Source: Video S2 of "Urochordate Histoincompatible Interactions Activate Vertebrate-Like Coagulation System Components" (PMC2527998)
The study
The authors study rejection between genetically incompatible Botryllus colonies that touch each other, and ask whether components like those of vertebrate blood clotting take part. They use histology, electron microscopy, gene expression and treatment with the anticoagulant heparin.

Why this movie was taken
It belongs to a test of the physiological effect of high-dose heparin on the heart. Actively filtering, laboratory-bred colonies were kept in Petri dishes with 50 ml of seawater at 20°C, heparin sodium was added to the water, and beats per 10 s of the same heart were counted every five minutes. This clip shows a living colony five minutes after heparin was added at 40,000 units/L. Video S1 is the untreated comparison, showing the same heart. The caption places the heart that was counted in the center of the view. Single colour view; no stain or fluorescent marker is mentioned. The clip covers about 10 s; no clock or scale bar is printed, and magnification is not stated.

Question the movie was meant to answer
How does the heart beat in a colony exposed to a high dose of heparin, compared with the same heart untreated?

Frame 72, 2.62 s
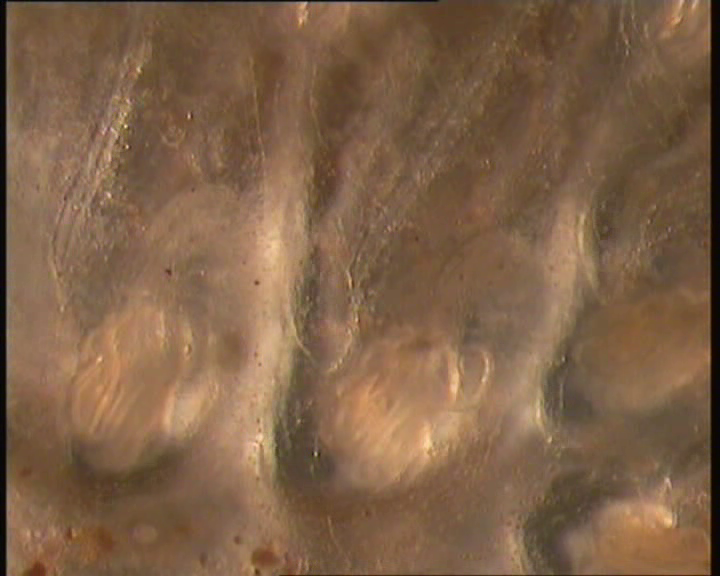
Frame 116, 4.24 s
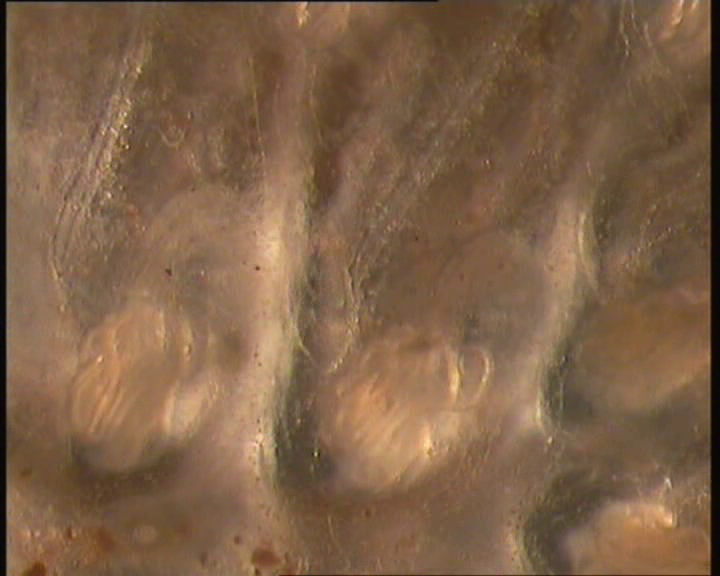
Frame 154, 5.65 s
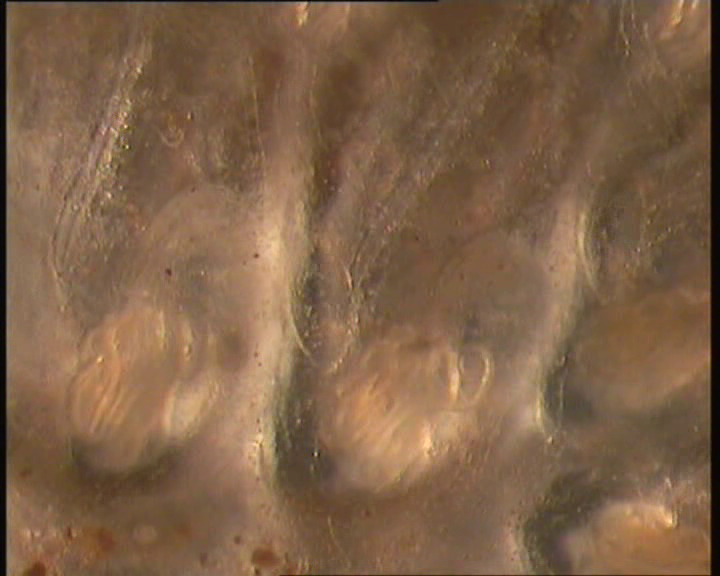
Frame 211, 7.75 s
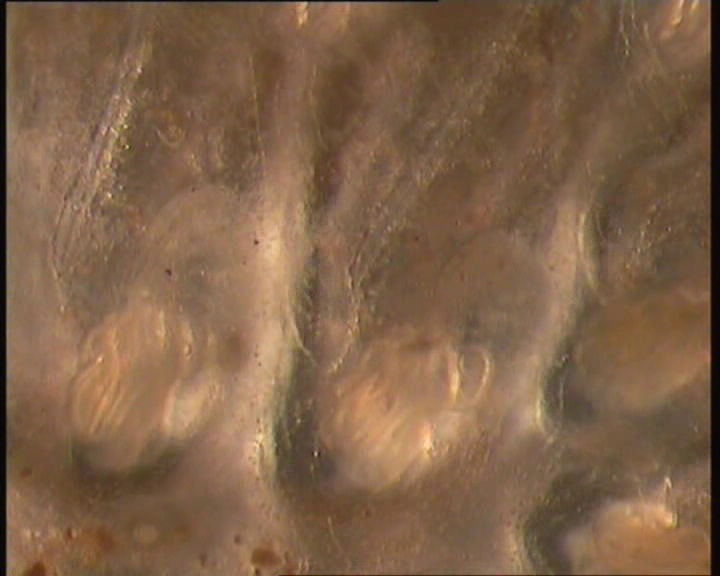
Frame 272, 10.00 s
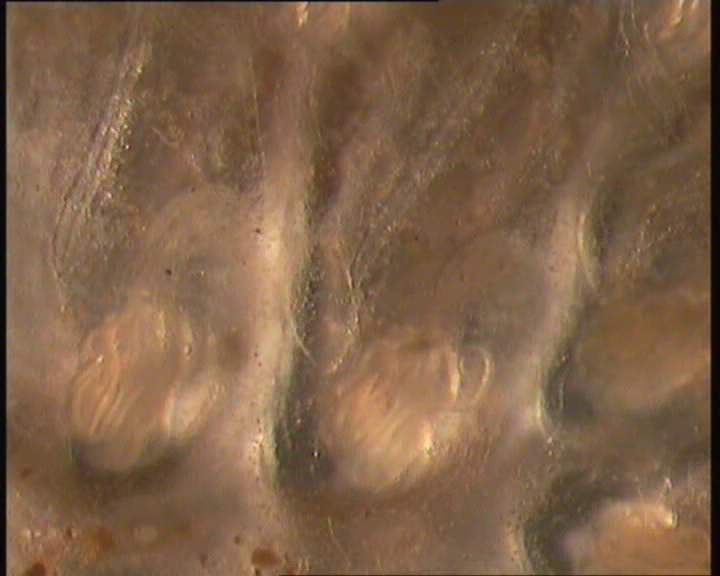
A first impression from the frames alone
The central heart's rest phase lengthens beat by beat and then it pauses, while each contraction stays the same. Seen: in the kymograph the wall edge re-forms near 0.95, 2.0, 3.05, 4.1, 5.2, 6.25, 7.45 and 8.7 s. Intervals are about 1.07 s, then about 1.2 and 1.25 s, and no wave follows up to 10.0 s. The edge is lost for about 0.35 s in every beat, early or late, so only the relaxed phase grows. Inference: the pacemaker at the stomach end is winding down, whereas conduction and muscle are unchanged. A gradual slowing before a pause fits the approach to a normal heart reversal, which is known in tunicates, and the clip may end just before it. Heparin acting on the pacemaker is the alternative. This matters for the test because a 10 s count that includes such a pause gives a low rate without any steady slowing.

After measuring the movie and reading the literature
Two sea-squirt hearts slow, then stop briefly
In a sea-squirt colony bathed in heparin, two of the four hearts in view wait longer between their last few beats and are still when the clip ends, while the other two beat on steadily.

What cannot be tested comes first. The clip ends before either stopped heart restarts, so neither a reversal nor heparin can be shown as the cause of the pause, and there is one untreated clip.

What is seen: 2 of the 4 measurable hearts slow and then stop. In the central heart, wave onsets are 28-30 frames apart for five intervals (SD 0.5), then 33 and 34, and then no wave comes for the remaining 44.6 frames. The contracted phase stays at 11-12 frames while rest goes from about 17-18 to 22, 23 and at least 34. 'Beat by beat' overstates this: two longer intervals and a pause cut off by the clip end.

A left heart, not noticed by the first reader, does the same earlier: intervals 31.6, 30.7, 33.4 and 40.2, then about 3 s of stillness. Its activity drops close to static tissue while the right and lower-right hearts keep theirs. A late flicker there proved to be a brightness change of the whole picture. One caution: at the lower rows of the left heart the contracted phase varies, so 'only rest grows' is clear for the central heart and partial for the left.

The film clock is sound. Two near-duplicate frame pairs can add at most two frames to one interval, and the right heart keeps 21-24 frames throughout.

Hearts here can run in either direction. In untreated S1 the left, central and right hearts run down in the image; in S2 the central and right run up and the left down. Since tunicate hearts reverse periodically (PMC5160921), running down before a reversal is my first choice, but only at about even odds: no reversed wave is seen, two coincident approaches in 10 s would be lucky, and the pauses appear only with heparin. Heparin making the pacemaker intermittent is close behind. The claim that conduction is unchanged was not established for the central heart.

The reader's counting argument fails for this clip. The central heart is slow from its first beat, 29 frames against 17.8 in S1. Without the lengthening and pause it would give about 9.4 beats instead of 8, so they explain about one of the seven beats lost. All four hearts are slower than in S1, and the left one runs in the same direction in both clips, so direction alone does not explain the slowing.

The paper reports the lower rate, the count of eight and occasional irregularity; Figure 5 plots mean counts only, about 12 at five minutes. The counted heart lies below that mean, its right neighbour on it. This is a known kind of event and a caution about 10 s counts of one heart, not a new phenomenon.

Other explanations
1. Heparin (or another effect of the added solution, or handling) making the pacemaker intermittent, without reversal: about 40%. For: all four hearts are slower than in S1 (central 29.0 vs 17.8, left about 31 vs 18.3, right 22.8 vs about 17.5, lower right about 24.4 vs 18); pauses seen only in the treated clip; text reports irregular rates. Against: 2 of 4 hearts in the same bath stay regular. May combine with the first account (heparin prolonging a reversal pause).
2. Random irregularity: about 8%. Against: same course in two hearts after steady beats.
3. Timing artefact: about 2%. Right heart is the internal clock.
4. Conduction block: weak. Both ends of the central heart miss together. Wall-streak travel in the left heart from y255 to y287 takes 7-8 frames on five beats and 7 on the last. The same tracking in the central heart jumps between features, though the y265 to y242 stretch takes about 5 frames on all eight beats.
5. 'The pause gives the low count without steady slowing': rejected for this clip. The central heart is slow from its first beat; at 29 frames it would give about 9.4 beats, against 8 counted and 15 in S1, so lengthening and pause explain about one of seven beats lost.

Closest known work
PMC5160921 (opened): Corella inflata. Nearest paper opened. Same: peristaltic heart that reverses periodically 'as has been observed in all other tunicates'; phases of 236-318 s and 160-220 beats; mean 0.70 Hz visceral and 0.68 Hz branchial, so direction alone hardly alters rate in that species. Differs: solitary animal, no heparin, no beat-by-beat timing or pause in the passages read.

PMC2527998 (source, opened): irregular rates under heparin, not described further.

PMC9720745 (opened by keyword): Botryllus brain and vessels; the passages returned do not time the heart.

Slowing and a pause before reversal in tunicates is recalled from older literature, not opened; searches 12-14, 17-19, 22, 23 and 27 did not return it.

Left as new: only the description of two neighbouring hearts in one Botryllus colony slowing and stopping at different times while two continue, and that the published control and treated clips show the counted heart beating in opposite directions.

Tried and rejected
- Reversed wave in the last frames: not found in the central or left heart.
- Possible left-heart event at frames 260-268: a global brightness drop.
- Backward drift of blood cells as a sign of reversal: patch correlations too weak, and slight backward drift also occurs in the previous rest.
- Duplicated frames as the cause: rejected by the right heart.
- Conduction in the central heart: wall-threshold lags change in opposite senses for onset and release (onset lag 4.1 to 1.8 frames, release lag about 6 to 7), and streak tracking jumps, so 'conduction unchanged' is not established there.
- Wall threshold at y320 and S1 right-heart peak picking (11-23 frames) were unreliable; for that heart the spectral period (17.4) is used.

